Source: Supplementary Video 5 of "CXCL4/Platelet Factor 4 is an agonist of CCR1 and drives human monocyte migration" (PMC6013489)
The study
The authors test whether the platelet chemokine CXCL4 makes human monocytes and the monocytic cell line THP-1 migrate, and through which receptor. They film cells in a TAXIScan, a horizontal device with a 5 µm deep microchannel. Cells are lined up at one end of a terrace, and chemokine, when used, is added at the other end, 260 µm away.

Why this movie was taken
The label in the frames reads "No Stimulus", so this is a control without chemokine, for comparison with CCL2 and CXCL4 gradients. The supplement lists Video 5 as monocytes with CXCL4 and Video 6 as monocytes without stimulus, so caption and label disagree. The cells are probably freshly isolated human monocytes, but THP-1 cells cannot be ruled out. Single panel, greyscale transmitted light, no fluorescent marker. At the start, cells are gathered along the upper edge. Kept at 37 °C; one frame per minute; the printed clock runs from 0 to 1 h 59 min. Scale bar 100 µm.

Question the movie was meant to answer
Without added chemokine, do cells enter and move along the channel, how many, and in what directions?

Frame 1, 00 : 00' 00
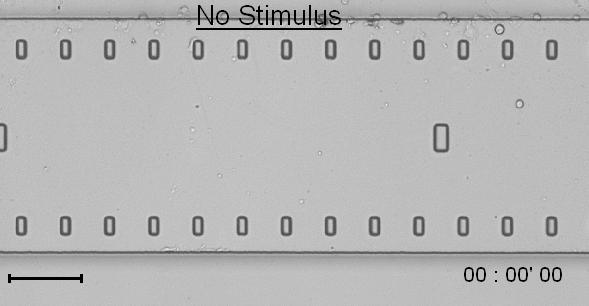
The system is a population of human blood monocytes, or possibly THP-1 cells, waiting at the entrance to a 5 µm deep slit. Monocytes leave the blood by crawling: actin polymerisation pushes out a front, adhesion to the surface gives grip, and myosin II contraction pulls up the rear. In other work, chemokines such as CCL2 act through G-protein-coupled receptors to bias that front toward the source. A slit shallower than a rounded monocyte makes a cell deform to enter, so entry itself tests motility.

With no chemokine added, as the printed label indicates, this run asks how much the cells crawl on their own and whether any direction is favoured. It sets the baseline for judging the CCL2 and CXCL4 responses.

At time zero most cells are clustered at the loading edge, some overlapping it. A few faint, flattened cells already lie between that edge and the first pillars, one of them curved around a pillar; squeezed thin, they give little contrast and are easy to miss. The terrace beyond the pillars is nearly empty. One round cell lies just inside the entrance and another already sits well into the terrace; both lack an obvious front or tail. They were probably carried in during loading, so they should not be counted as migrants. The smaller scattered particles are probably debris or platelets, and the flattened material at the far edge cannot be identified. One frame cannot show movement.

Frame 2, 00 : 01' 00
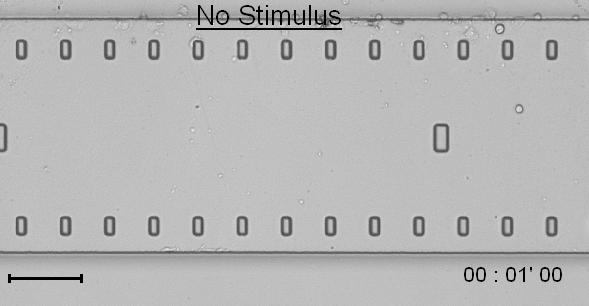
The monocytes are already active just inside the entrance: within one minute some of the faint, flattened cells between the loading edge and the first pillars have changed outline. Rapid reshaping of this kind is probably actin-driven spreading against floor and roof, and it occurs without added chemokine, but no cell has moved beyond the first pillars. The round cell just inside the entrance is essentially where it was. One minute is too short to separate spreading in place from crawling.

The isolated round cell already on the terrace moved about 7 µm away from the loading edge. That pace would be brisk for a crawling monocyte, yet the cell stays round, with no visible protrusion or tail. It is therefore probably weakly attached and carried by residual flow after loading. Nearby small particles hold still, which argues against stage drift but not against flow, since they may be stuck to the surface. Active crawling with a front too thin to see here remains possible; steady straight drift would favour flow, while shape change and turning would favour crawling.

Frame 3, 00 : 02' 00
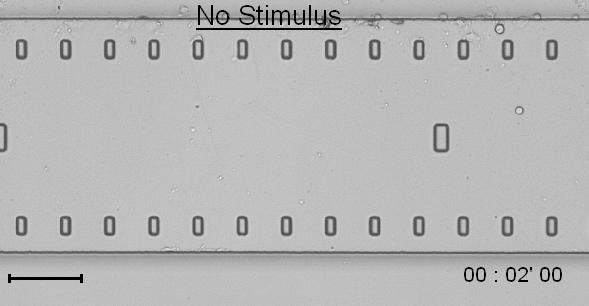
One flattened monocyte near the entrance now looks as if it is crawling inward: its faint outline, close to the round cell, has changed shape again and shifted to the near corner of a first-row pillar. Others between the loading edge and the pillars also keep reshaping. Actin-driven protrusion in the narrow gap is the likely cause, and it needs no added chemokine. None has passed the first pillars. The round cell just inside the entrance keeps its place and outline.

The isolated cell on the terrace has slowed sharply. It moved only about 2 µm further from the loading edge, against roughly 7 µm in the minute before, and is still round with no visible front or tail. Slowing along the same line without a shape change strengthens the passive-drift reading: either residual loading flow is dying away, or the cell is gaining grip on the surface or becoming wedged between floor and roof. These cannot be separated here, and a brief pause in crawling is less likely but possible.

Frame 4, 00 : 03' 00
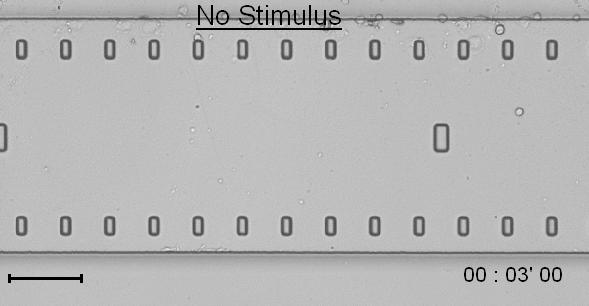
Monocytes at the entrance continue to spread and shift inward in the slit. The flattened cell near the round cell has moved from the corner of a first-row pillar to lie beside it as a broad, thin disc, and other faint outlines just inside the entrance have changed shape. Thin actin-driven protrusions are the likely cause; passive flattening under the roof would not easily explain the shift from corner to flank, although one interval is short. None of these outlines has clearly passed the first pillars.

The isolated cell on the terrace advanced only about 2 µm further along the same line and is still round. This continued slowing fits drift that is fading or being resisted by adhesion or wedging. The round cell at the entrance barely moved. The rest of the terrace shows no new cells, so directed crossing has not begun.

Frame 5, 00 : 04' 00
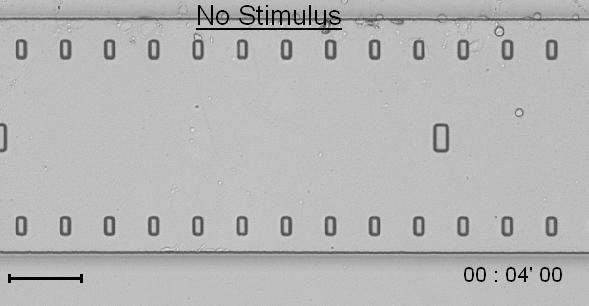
Monocytes at the loading edge now look more convincingly as if they are spreading into the slit. Faint, flattened outlines have changed shape again, and more of them lie inside the entrance; near the round cell, some now reach level with the first pillars, in the gaps between them. Repeated reshaping at several places favours active, actin-driven spreading over passive flattening under the roof, though cell borders are too faint to identify fronts or follow each cell with confidence. If this is crawling, it needs no added chemokine: adhesion to the surface and confinement can probably trigger spontaneous protrusion. Inward movement alone does not show attraction, because cells starting at one edge have open space mainly on that side.

The two round cells behave differently. Each shifts only about 1–3 µm further inward without polarising, which fits weak residual drift better than crawling. The middle of the terrace gains no new cells.

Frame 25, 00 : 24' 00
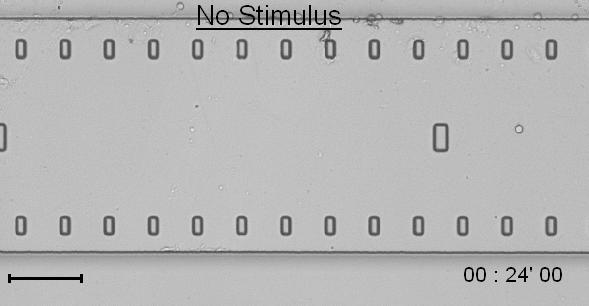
The one cell to cross the terrace in this interval probably did so passively, while monocytes crawling on their own stay mostly near the entrance. The round cell from the entrance drifted past the first pillars by about 13 min, then swept straight across and lay beyond the far edge at 19 min. It moved in jumps of about 60–80 µm in a minute, separated by near pauses, and stayed round without a front or tail. Human monocytes crawling toward an attractant average about 4 µm/min (PMC4848558), so pulses of flow carrying a loosely held cell explain this better than migration; it should not be counted as a response.

The isolated round cell moved only about 22 µm inward in the 20 minutes, and 1–2 µm per minute while the other cell swept past. It is therefore probably held by adhesion or wedging, and is a poor gauge of flow.

Active crawling is clearest in a flattened cell at the side of the field: by 24 minutes it is past the first pillars, having moved inward at roughly 10 µm/min over the last few minutes while changing outline. Speed plus reshaping fits actin-driven crawling. Other faint, spread cells reshape among the first pillars, and at least one extends around a pillar and then withdraws, suggesting spontaneous protrusion without sustained direction.

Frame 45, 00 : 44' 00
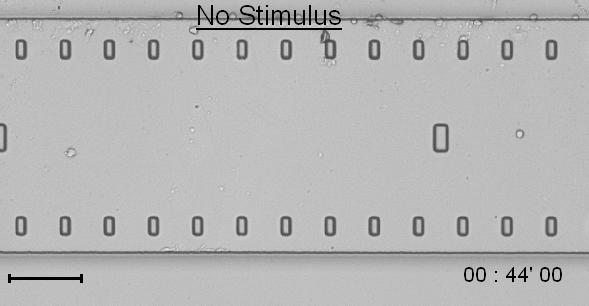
Without added chemokine, most monocytes remain near the entrance, and only one new cell has reached mid-terrace. It is the flattened cell that passed the first pillars at the side of the field. It travelled about 130 µm net, nearly all of it in 16 minutes at roughly 8 µm/min, and went sideways about as much as inward; its elongated, repeatedly reshaped body and diagonal course argue against simple flow straight across the slit. From about 40 minutes it nearly stopped, having ruffled and then become compact. Continued reshaping without displacement suggests active protrusion that is no longer stably polarised.

Other cells still reshape and shift locally near the first pillars, and granular, cell-like material now protrudes just past one pillar. Motility is therefore present, but sustained crossing by crawling has not been seen.

The isolated round cell moved only about 7 µm further inward, still unpolarised. Its slowing to roughly 0.3 µm/min fits fading drift or increasing adhesion or wedging.

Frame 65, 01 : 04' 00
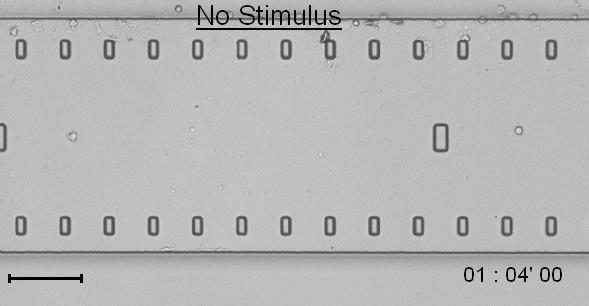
Without added chemokine, the monocytes have made no further net advance: no new cell has clearly reached mid-terrace, and both cells already there have moved back toward the loading edge. The crawling cell retreated about 22 µm in 20 minutes while its small, granular outline kept changing. That reversal fits a cell whose actin front forms and collapses without a stable external cue, although weak backward flow could contribute.

The isolated round cell also went back, by about 4–5 µm, still unpolarised, so fading inward drift no longer explains its path. A weak reversal of flow is a plausible cause; the stationary small particles do not rule this out if they are stuck. The larger displacement of the reshaping cell hints at active movement but does not prove it, since the two may adhere differently.

Near the first pillars, cells continue to spread, round up and shift locally; one elongated cell became compact within about two minutes. The machinery for protrusion and contraction therefore still appears active, but it yields little sustained crossing.

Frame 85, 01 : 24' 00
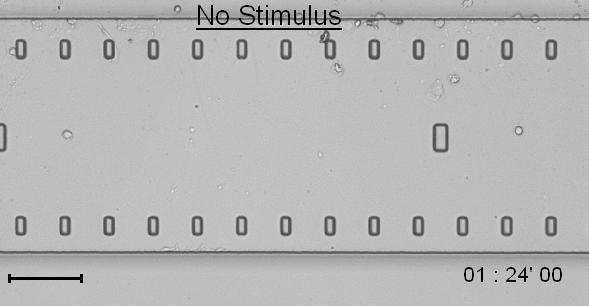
Without added chemokine, two more monocytes have committed to the terrace. One slipped around a first-row pillar at about 66–69 min, and the other, the elongated cell that had become compact, slid past the next pillar at about 75–77 min; they now lie side by side roughly 30–40 µm beyond. Over the last four minutes each alternated between a thin, spread form and a compact one while gaining only about 10 µm. Cycles of actin-driven spreading and actomyosin contraction could produce this; human monocytes elsewhere also alternate between fan-like and compact outlines as planar protrusions are remodelled and reoriented (PMC4848558).

A long, thin cell shows why protrusion does not guarantee departure: it stretched about 65 µm past a pillar, then largely withdrew within four minutes, while its rear stayed fixed near the loading edge. The rear probably remains adherent. At the side of the field another reshaping cell is squeezing along the end pillar. The cell just past a different pillar advanced only slightly, and the small granular mid-terrace cell shifted about 7 µm, mostly sideways.

The isolated round cell is stationary, but as it is probably held, the better evidence against flow is that the entering cells reshape and move at different times. Inward entry still need not mean attraction, since open space lies that way.

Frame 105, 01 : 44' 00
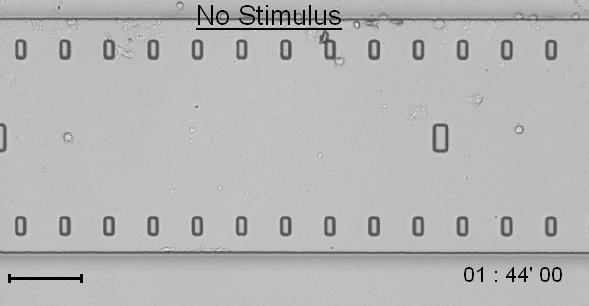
Without added chemokine, the two monocytes that had entered side by side first meet and then part. Until about 89 min they advance almost in contact; from 90 min they separate to opposite sides, and their spacing widens from about 30 to 80 µm. Each ends roughly 40 µm from its place 20 minutes earlier. The two exchange spread and compact forms, so shape does not identify them, but their positions can be followed. One had reached the tip of the central pillar by about 90 min, fell back about 10 µm and veered away. Repulsion after contact is possible, as when colliding Drosophila haemocytes repel each other (PMC4398973), but independent turning would look the same. A shared flow would hardly split neighbours this way.

The long cell tethered near the entrance kept extending past its pillar and withdrawing until, at about 99–104 min, the fixed rear part shortened and slid inward. Its front now extends irregular processes toward the next pillar. Freeing of an adherent rear is the probable change.

The side cell cleared the end pillar at about 88 min, spread, and left the field sideways by 98 min. The cell lingering just past another pillar rounded up and slipped back about 8 µm, and the mid-terrace granular cell shifted only about 4 µm. Spontaneous motility persists, but no crawling cell has crossed.

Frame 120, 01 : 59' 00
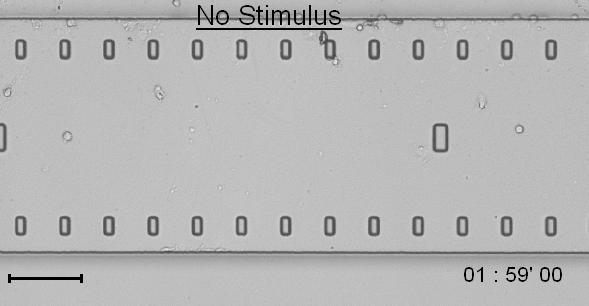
Without added chemokine, monocytes are still starting to crawl late in the recording. The long cell that had been tethered near the entrance is now well into the terrace: once its rear came free of the entrance, it kept a front and a trailing tail and travelled about 70 µm in 15 minutes, almost as far sideways as inward, at about 6 µm/min over the last few minutes while spreading and compacting. After roughly 40 minutes of probing from one anchored rear, this suggests that rear detachment had limited its departure; in human monocytes Rho signalling supports tail retraction (PMC4848558).

One of the parted neighbours advanced about 50 µm along the side of the central pillar, then lingered there, passing from compact to elongated to barely visible, as expected if protrusion and contraction continue without a stable front. The other moved only about 10 µm. A reshaping cell has re-entered at the side of the field from about 110 min, close to where one had left 12 minutes earlier, so it is probably the same cell. The mid-terrace granular cell has rounded up and nearly stopped ruffling, and the isolated round cell stays put.

Over two hours, about five probable crawling migrants passed the first pillars, on varied paths, and none crossed; the only cell to cross was the early round one, probably carried by flow. This is a low but real baseline of spontaneous motility, and inward bias probably reflects the starting edge.

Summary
Monocytes crawl by pushing out an actin-rich front, gripping the surface and contracting the rear; here they had to do so in a 5 µm slit without added chemokine. At 0 min most sat at the loading edge, with a few faint, flattened cells already just inside it. These reshaped and moved among the first pillars within minutes, but most stayed near the entrance. A round cell from the entrance crossed the whole terrace and left by the far edge at 19 min, in jumps of about 60–80 µm in a minute without polarising, so it was probably carried by flow. By 24 min one flattened cell had crawled past the pillars at the side of the field; it reached mid-terrace by 40 min, slipped back by 64 min and was rounded at the end. Two neighbours passed the pillars at about 69 and 77 min, came nearly into contact, and parted from 90 min, one going on to the central pillar, roughly 180 µm from the loading edge. A side cell passed the pillars at about 88 min. A long cell, anchored by its rear near the entrance from about 66 min, pulled free at about 99–105 min and then travelled about 70 µm. Another round cell, present from the start, drifted inward early, then nearly stopped.

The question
Mostly answered. Cells do enter and crawl without added chemokine, but few. At 119 min about five probable migrants lie beyond the first pillars: the mid-terrace cell, the diverging pair, the formerly tethered cell and the side cell, which probably left the field and returned. One further cell lingers just past a pillar. None crossed by crawling; I exclude the two round cells, one of which was carried across. Net movement was mostly inward, but with large sideways components, divergence and reversals; starting at one edge favours inward movement anyway. The 0, 17–19, 24, 84 and 119 min frames show this best. In the companion movie labelled CXCL4, about 17 cells lie beyond the first pillars at 119 min, so this run is the low baseline, although one run of each, with unequal loading, proves little. The label is probably right: the file supplied as Video 6, described as unstimulated monocytes, contains the same recording, and a movie labelled CXCL4 sits in the Video 4 file. This is probably a duplicated control and an offset in numbering. Thin cells may still be missed.

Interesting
1. Migrating cells alternate between thin, spread and compact, granular forms within minutes. This could be cycles of actin protrusion and myosin contraction, or the reorienting planar protrusions that make human monocytes appear to flutter (PMC4848558), though a 5 µm roof leaves little room to tilt. I am confident of the shape change, less of the cause. Test: film F-actin and myosin II reporters at shorter intervals, with ROCK or Arp2/3 inhibitors.

2. Four of the five migrants passed the pillars after 64 min. For one, a cause is visible: its front probed past a pillar for tens of minutes while its rear stayed put, and it left once the rear came free. Adhesion that outlasts protrusion may delay other departures, but slow activation or chance could too. I am fairly sure of the tether, not of its generality. Test: integrin blockade or varied coatings, with ROCK inhibition to prevent rear retraction.

3. One round cell was swept across the terrace while another, also unpolarised, moved only 1–2 µm per minute. Adhesion or wedging probably held the second, so a still cell does not exclude flow, and end-point counts could mistake carried cells for migrants. Confidence is high for the contrast and moderate for flow. Test: add inert beads to report flow, and viability and CD14 dyes to identify round cells.

